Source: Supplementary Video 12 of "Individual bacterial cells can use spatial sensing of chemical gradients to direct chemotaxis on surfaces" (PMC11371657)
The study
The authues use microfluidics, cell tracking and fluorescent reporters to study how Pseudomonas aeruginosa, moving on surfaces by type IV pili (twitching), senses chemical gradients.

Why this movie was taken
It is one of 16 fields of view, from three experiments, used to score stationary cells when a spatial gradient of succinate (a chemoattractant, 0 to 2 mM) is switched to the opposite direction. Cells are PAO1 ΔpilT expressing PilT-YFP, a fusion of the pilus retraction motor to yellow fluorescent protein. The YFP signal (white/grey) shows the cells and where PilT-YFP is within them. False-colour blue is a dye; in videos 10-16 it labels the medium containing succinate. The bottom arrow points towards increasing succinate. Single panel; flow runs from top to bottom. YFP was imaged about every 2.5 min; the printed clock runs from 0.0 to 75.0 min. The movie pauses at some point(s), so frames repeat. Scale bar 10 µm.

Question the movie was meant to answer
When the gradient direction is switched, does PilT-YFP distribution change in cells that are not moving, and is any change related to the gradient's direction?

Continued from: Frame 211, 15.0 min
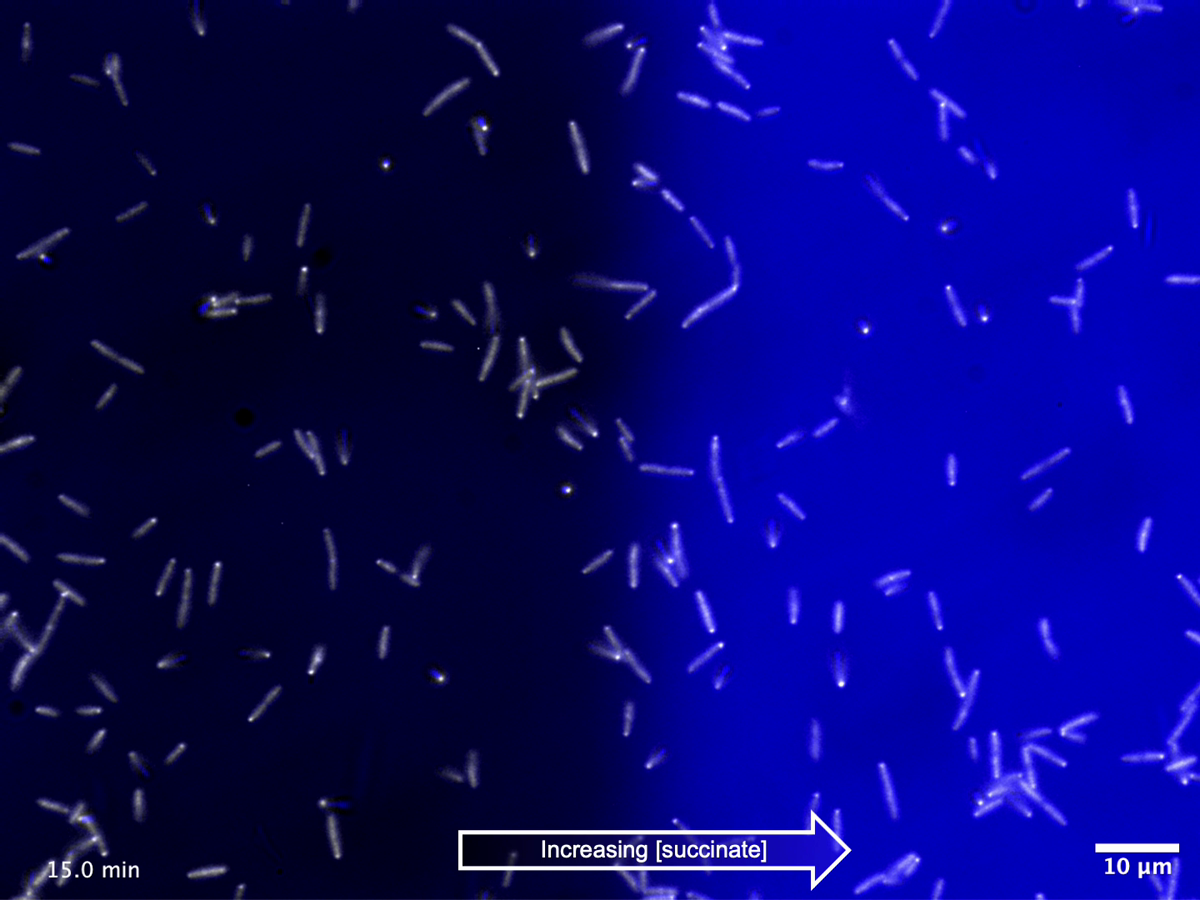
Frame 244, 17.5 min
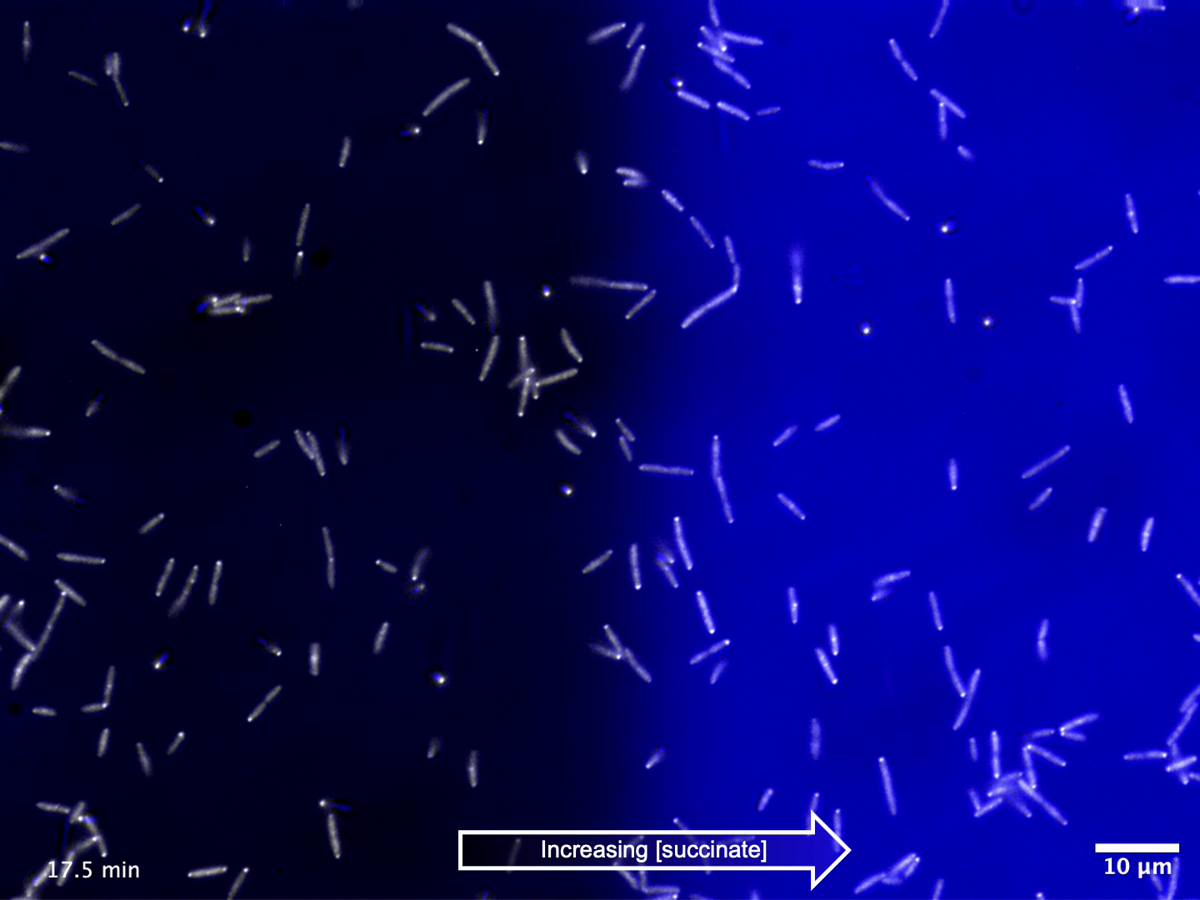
The bacteria are still in the original succinate gradient, so this interval extends the baseline. Many attached cells keep PilT-YFP where it was: the long paired rods and the near-horizontal rod beside the boundary hold their polar spots, and the angled chain just upstream is almost unchanged.

What changes most is how cells sit on the surface. In succinate-rich medium, a tilted cell with a bright downstream pole is replaced by a flat rod, probably the same cell, still brightest at that pole, so its asymmetry may have been genuine rather than only a product of tilt. Conversely, a full-length rod at the succinate-poor edge gives way to a short, nearly upright cell, either tipped up or replaced.

A small rod deeper in the succinate keeps its brighter spot at the downstream pole, about 1.5 to 2.5 times the other pole, as it has since the start. Its spot looks stronger than one interval ago but only returns to its earlier level, which shows how much a stable pole fluctuates without any reversal. Elsewhere cells leave and arrive, with no shared bias along the gradient.

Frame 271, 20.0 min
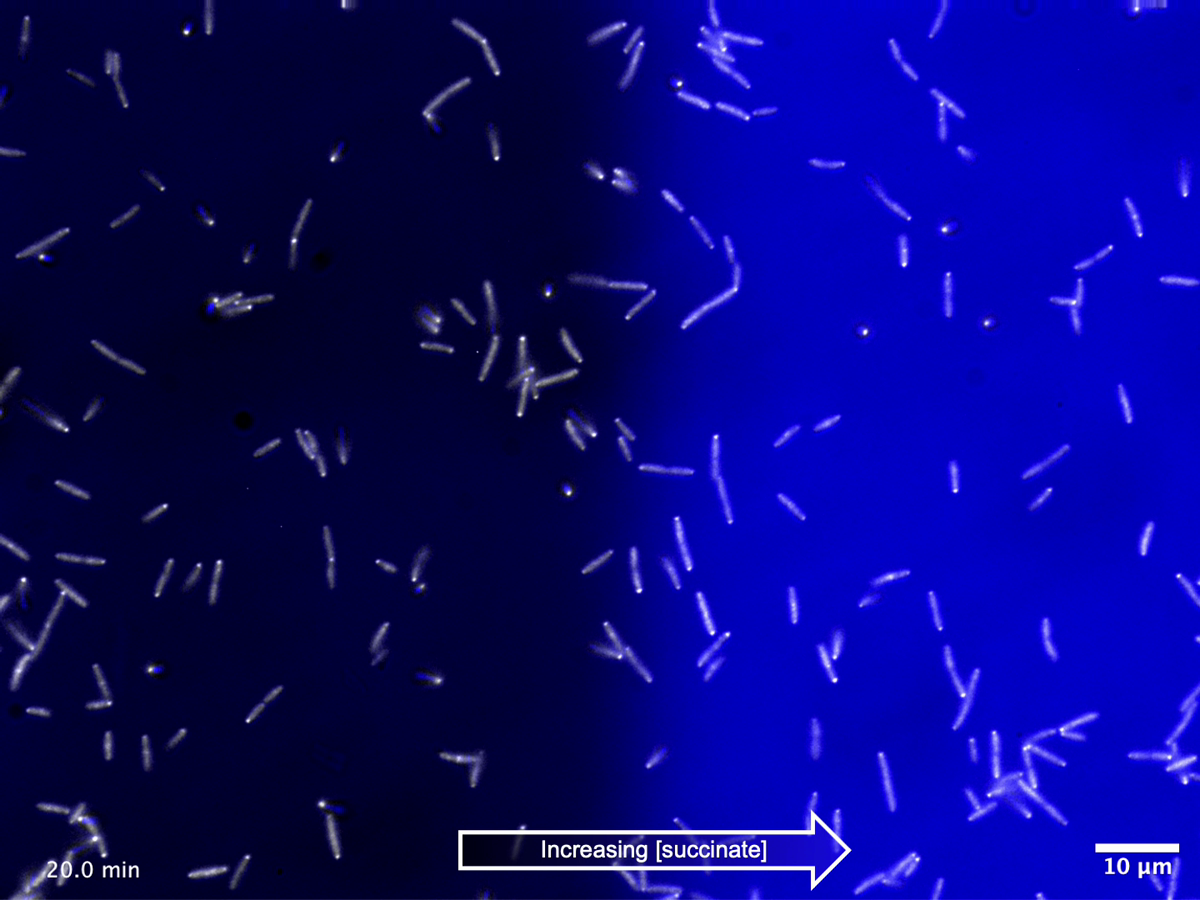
Division and pole-anchored pivoting are reshaping the population, while the unreversed gradient keeps this in the baseline. Deep in the succinate-poor medium, a long, constricted rod is replaced by a short cell at its upstream end, probably because it divided and the downstream daughter, already partly off the surface, was lost. On either side, two flat rods still carry their brightest PilT-YFP spots at opposite poles, one downstream and one upstream, so cells in the same surroundings can hold different, stable polarities.

Nearby, a rod swings about the pole touching its neighbour while that contact stays put, as expected if one pole is anchored; flow or pilus pulling could turn it. A tilted cell now lies flat and its bright pole looks less dominant, again showing that tilt can exaggerate asymmetry. The rods at the boundary mostly keep their spots, and cells are lost on both sides, including a tilted one in the succinate.

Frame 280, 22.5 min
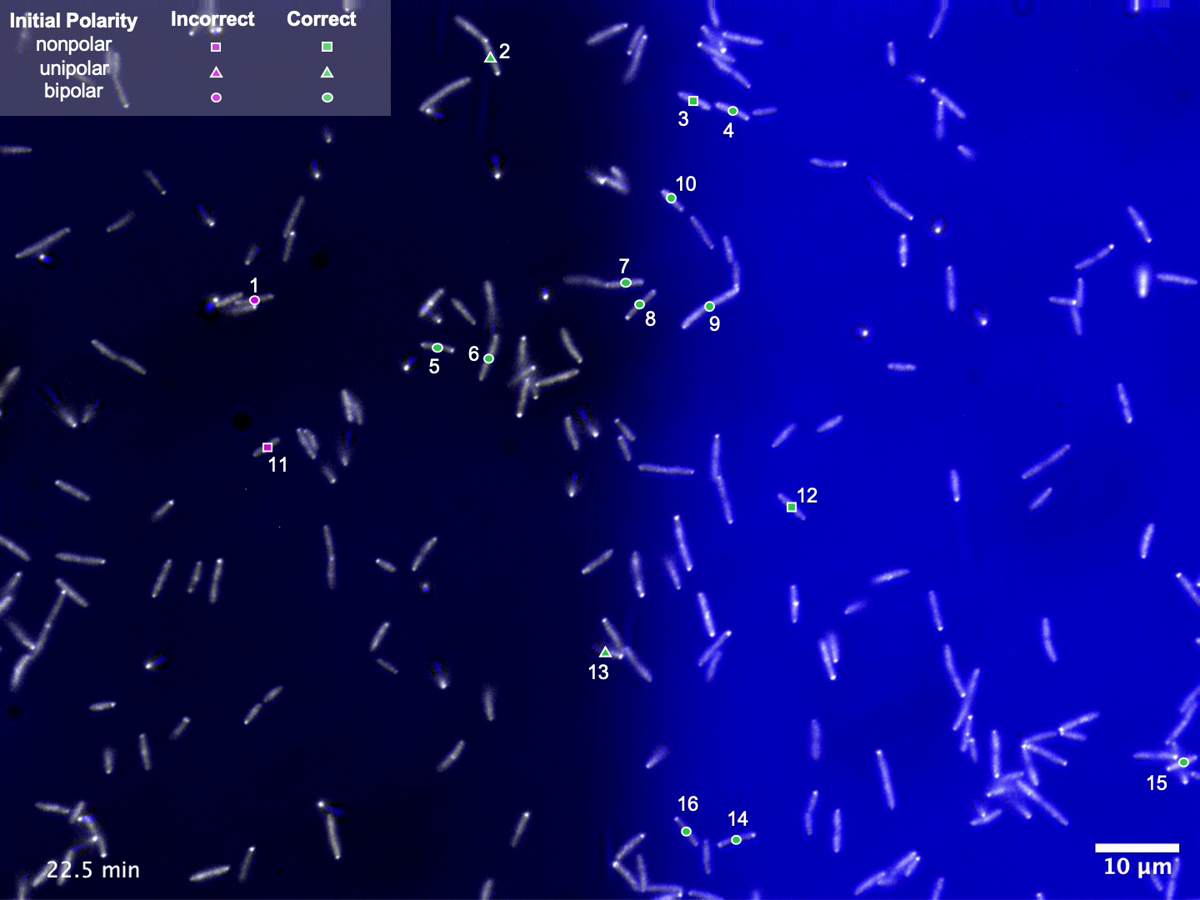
The bacteria now stand at what is probably their last reference state before the reversal: the gradient arrow has gone, but the dye shows succinate still on its original side, so no response to a new gradient can be read yet. The authors' marks sort 16 cells by starting PilT-YFP polarity: 11 bipolar, 3 nonpolar and 2 unipolar. With PilT already at both poles, a bipolar cell could probably repolarise by shifting the balance between them, with no need to build a new site.

Fourteen cells are labelled "correct" and two "incorrect", presumably whether later repolarisation matches the new gradient; these are the authors' verdicts, not changes visible here. Both "incorrect" cells lie deep in succinate-poor medium, where the gradient is shallow, but two is too few to infer a cause.

Meanwhile, what looked like one rod with a bright mid-length spot has resolved into two offset cells. The lower one is the cell that has twitched about 18 µm upstream since the start, bright pole leading, until it met the rod above and began to slide past it; so the spot was that cell's own pole at a contact, not a division site. A blurred tilted group by the boundary cluster now lies flatter.

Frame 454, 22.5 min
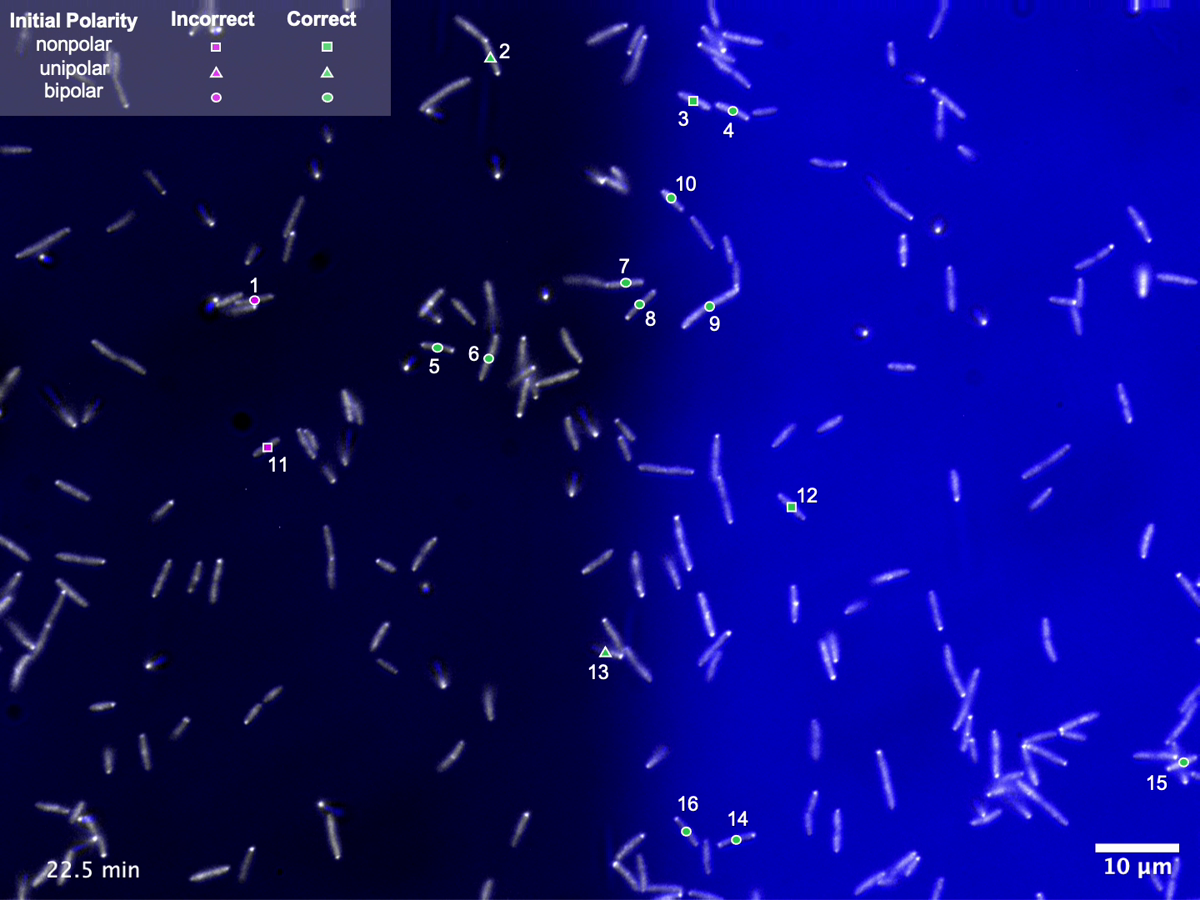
The bacteria have not advanced in time: the clock stays at 22.5 min and every cell, polar PilT-YFP spot and the succinate boundary is unchanged, so the movie is paused and this stillness says nothing about how stable polarity is.

The held image does refine one earlier idea. I linked the two "incorrect" cells to shallow gradient deep in succinate-poor medium, but cell 15 sits just as far from the boundary, deep in the succinate, and is marked "correct", so distance alone does not separate the outcomes. Most of the marked cells do lie near the boundary, where the concentration difference between a cell's two poles is largest.

The 16 marked cells are a small minority, and the unmarked cells probably moved, were lost or did not repolarise clearly. The marks therefore speak to the direction of repolarisation, not to how often cells repolarise.

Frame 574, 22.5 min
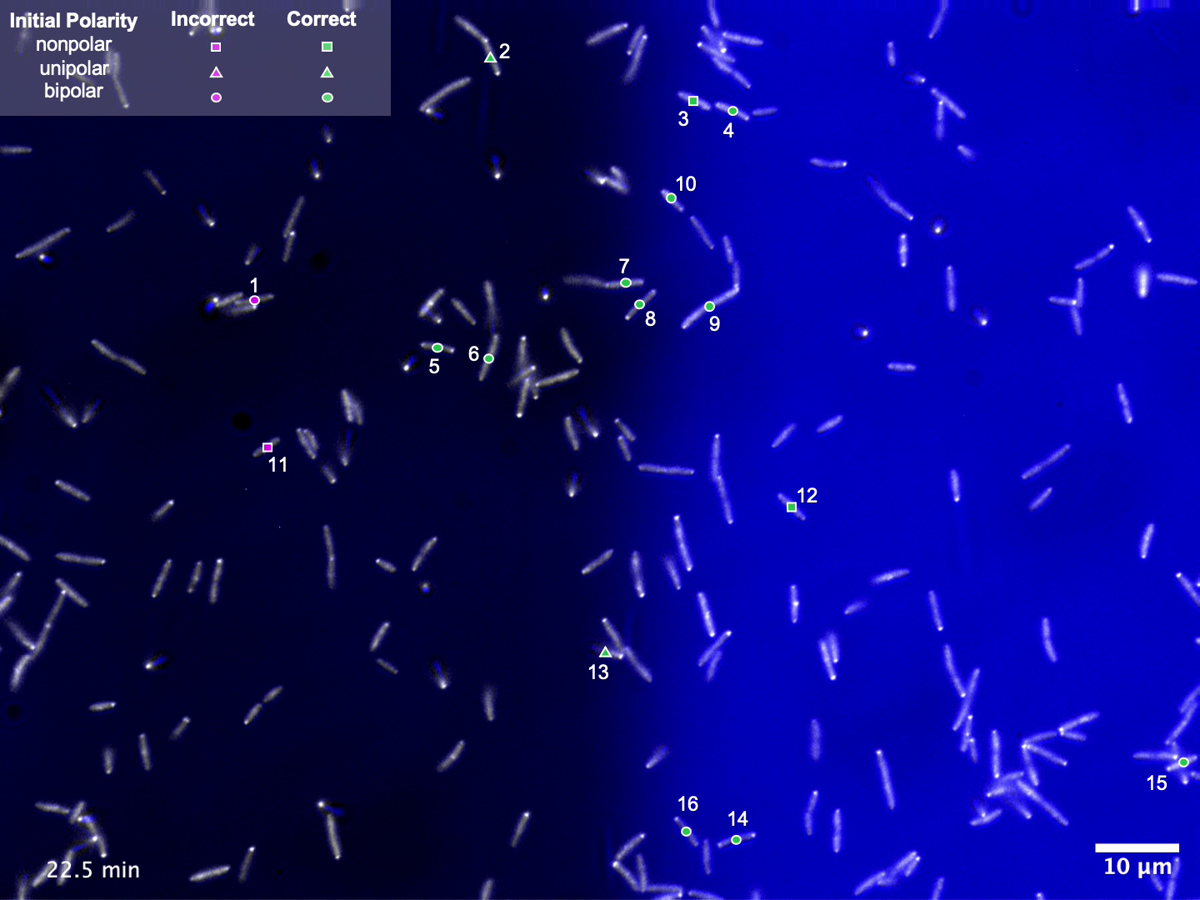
The bacteria are still held at 22.5 min: no cell, polar PilT-YFP spot or part of the succinate boundary has changed, because the movie remains paused. The gradient has not reversed, so this adds nothing about the stability of PilT polarity or the response to reversal.

The held image does show that the two "incorrect" cells start from different situations. Cell 1, scored bipolar, lies packed against other rods and close to a tilted cell, so PilT at a neighbour's pole could be mistaken for its own. Cell 11, scored nonpolar, lies apart from its neighbours, so contact is a less likely explanation for its verdict. Having no dominant site, it would have to build PilT up at a pole, and chance could perhaps decide which one where the gradient is shallow.

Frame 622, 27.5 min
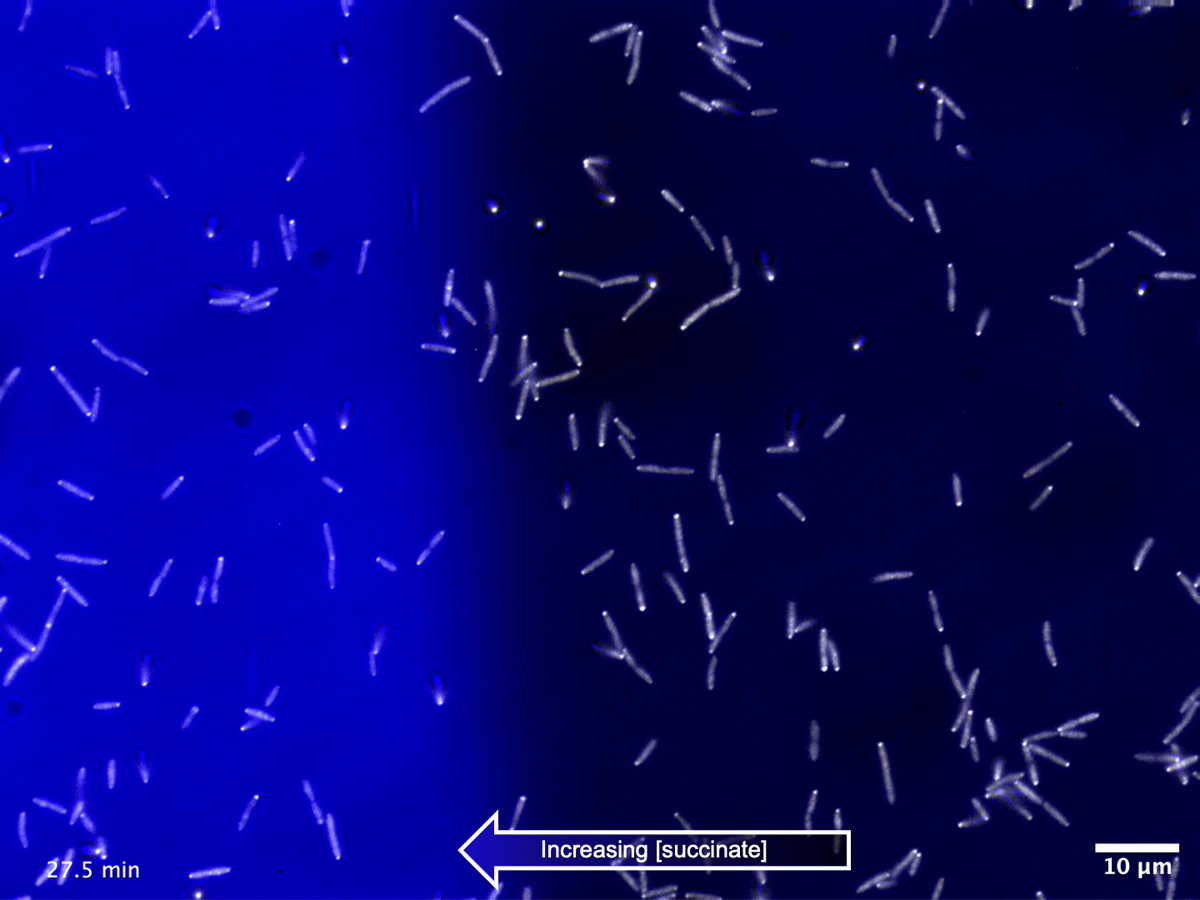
The succinate gradient has now reversed, so the bacteria enter the test phase: by 25.0 min the dyed medium lies on the opposite side, and by 27.5 min its boundary is sharper. Each stationary cell now has its other pole facing up the gradient, without having moved.

No clear population-wide swap of PilT-YFP follows within this short time. Two marked cells even enter the test with the wrong pole favoured: cell 5, now close to the boundary, and cell 12, deep in the succinate-poor side, are each about 1.3 times brighter at the pole facing away from succinate. Cell 6, right at the new boundary, has nearly equal poles. Cell 4 tips up onto its succinate-facing pole, so it cannot be scored here. Polar spots look crisper at 27.5 than at 25.0 min across the field, probably from better focus rather than PilT recruitment.

The boundary has also shifted by about 19 µm, leaving many marked cells farther from it, so my earlier link to steep gradients needs caution. Both "incorrect" cells went from low to high succinate, a temporal change that could matter too.

An upright cell now sits where cells 7 and 8 meet, contributing a spot that could mimic relocation, while some rods continue to constrict or separate.

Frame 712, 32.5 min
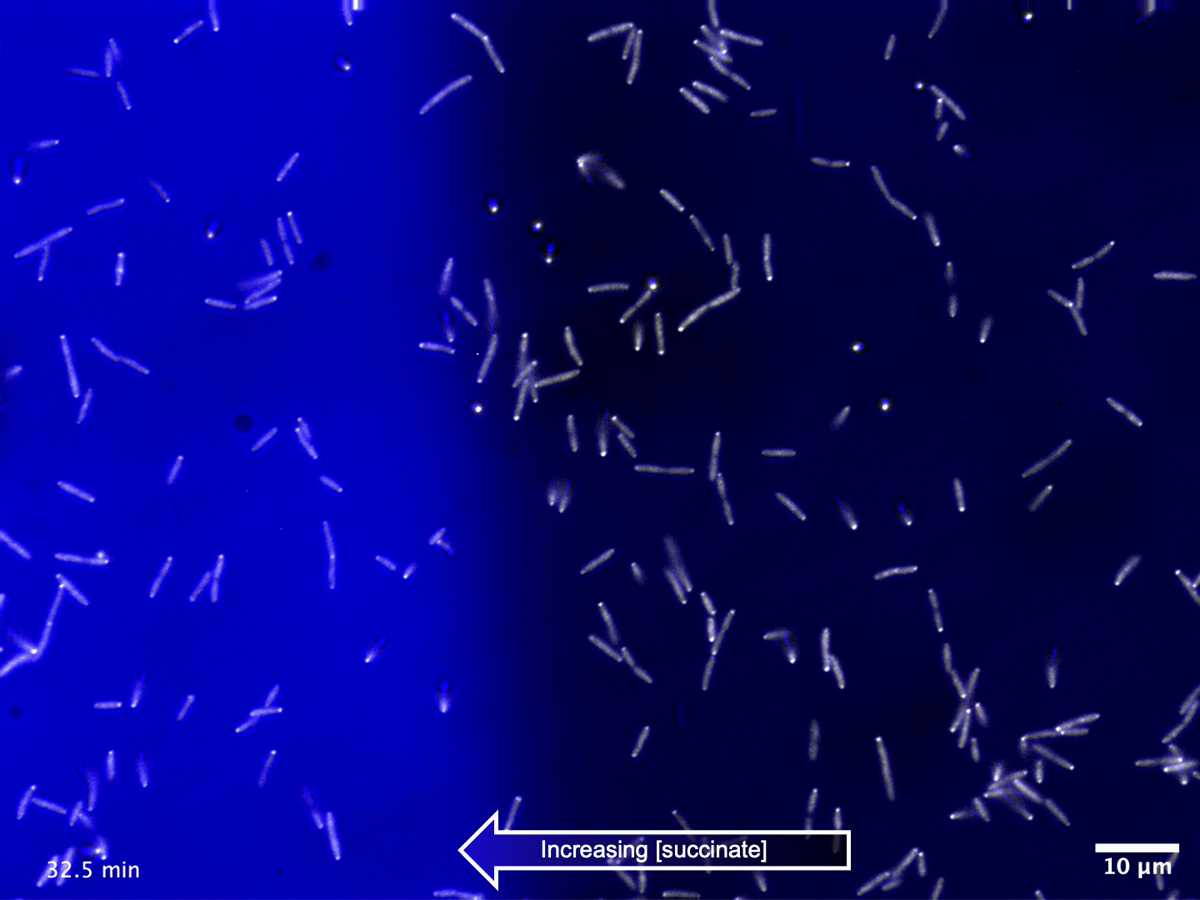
Some of the bacteria now shift PilT-YFP to the pole facing the new succinate side, at least 7.5 minutes into the reversed gradient, while most others keep their old arrangement. Cell 6, flat and fixed at the boundary, is the clearest: its poles were about equal before the reversal, and by 32.5 min the succinate-facing pole is nearly twice as bright as the other. Cell 5 hardly moves, yet its brighter spot has passed from the far pole to the succinate-facing one. Cells 4 and 7 also now favour the succinate-facing pole, but cell 4 has lain down and slid toward succinate and cell 7 has lost a neighbour and edged forward, so movement is mixed in. Cell 12 still favours the far pole.

The change in a non-moving cell is what sensing across the cell length would produce, though cell 5 also flickered between poles in the baseline.

Tilt still misleads: cell 13 lies flat by 32.5 min and its poles are then about equal, so much of its earlier one-sided look came from tilt. An upright cell that sat on the end of a short rod is gone, taking its bright spot with it. Farther into succinate-poor medium, one rod has separated into two short daughters, while several cells have left or arrived.

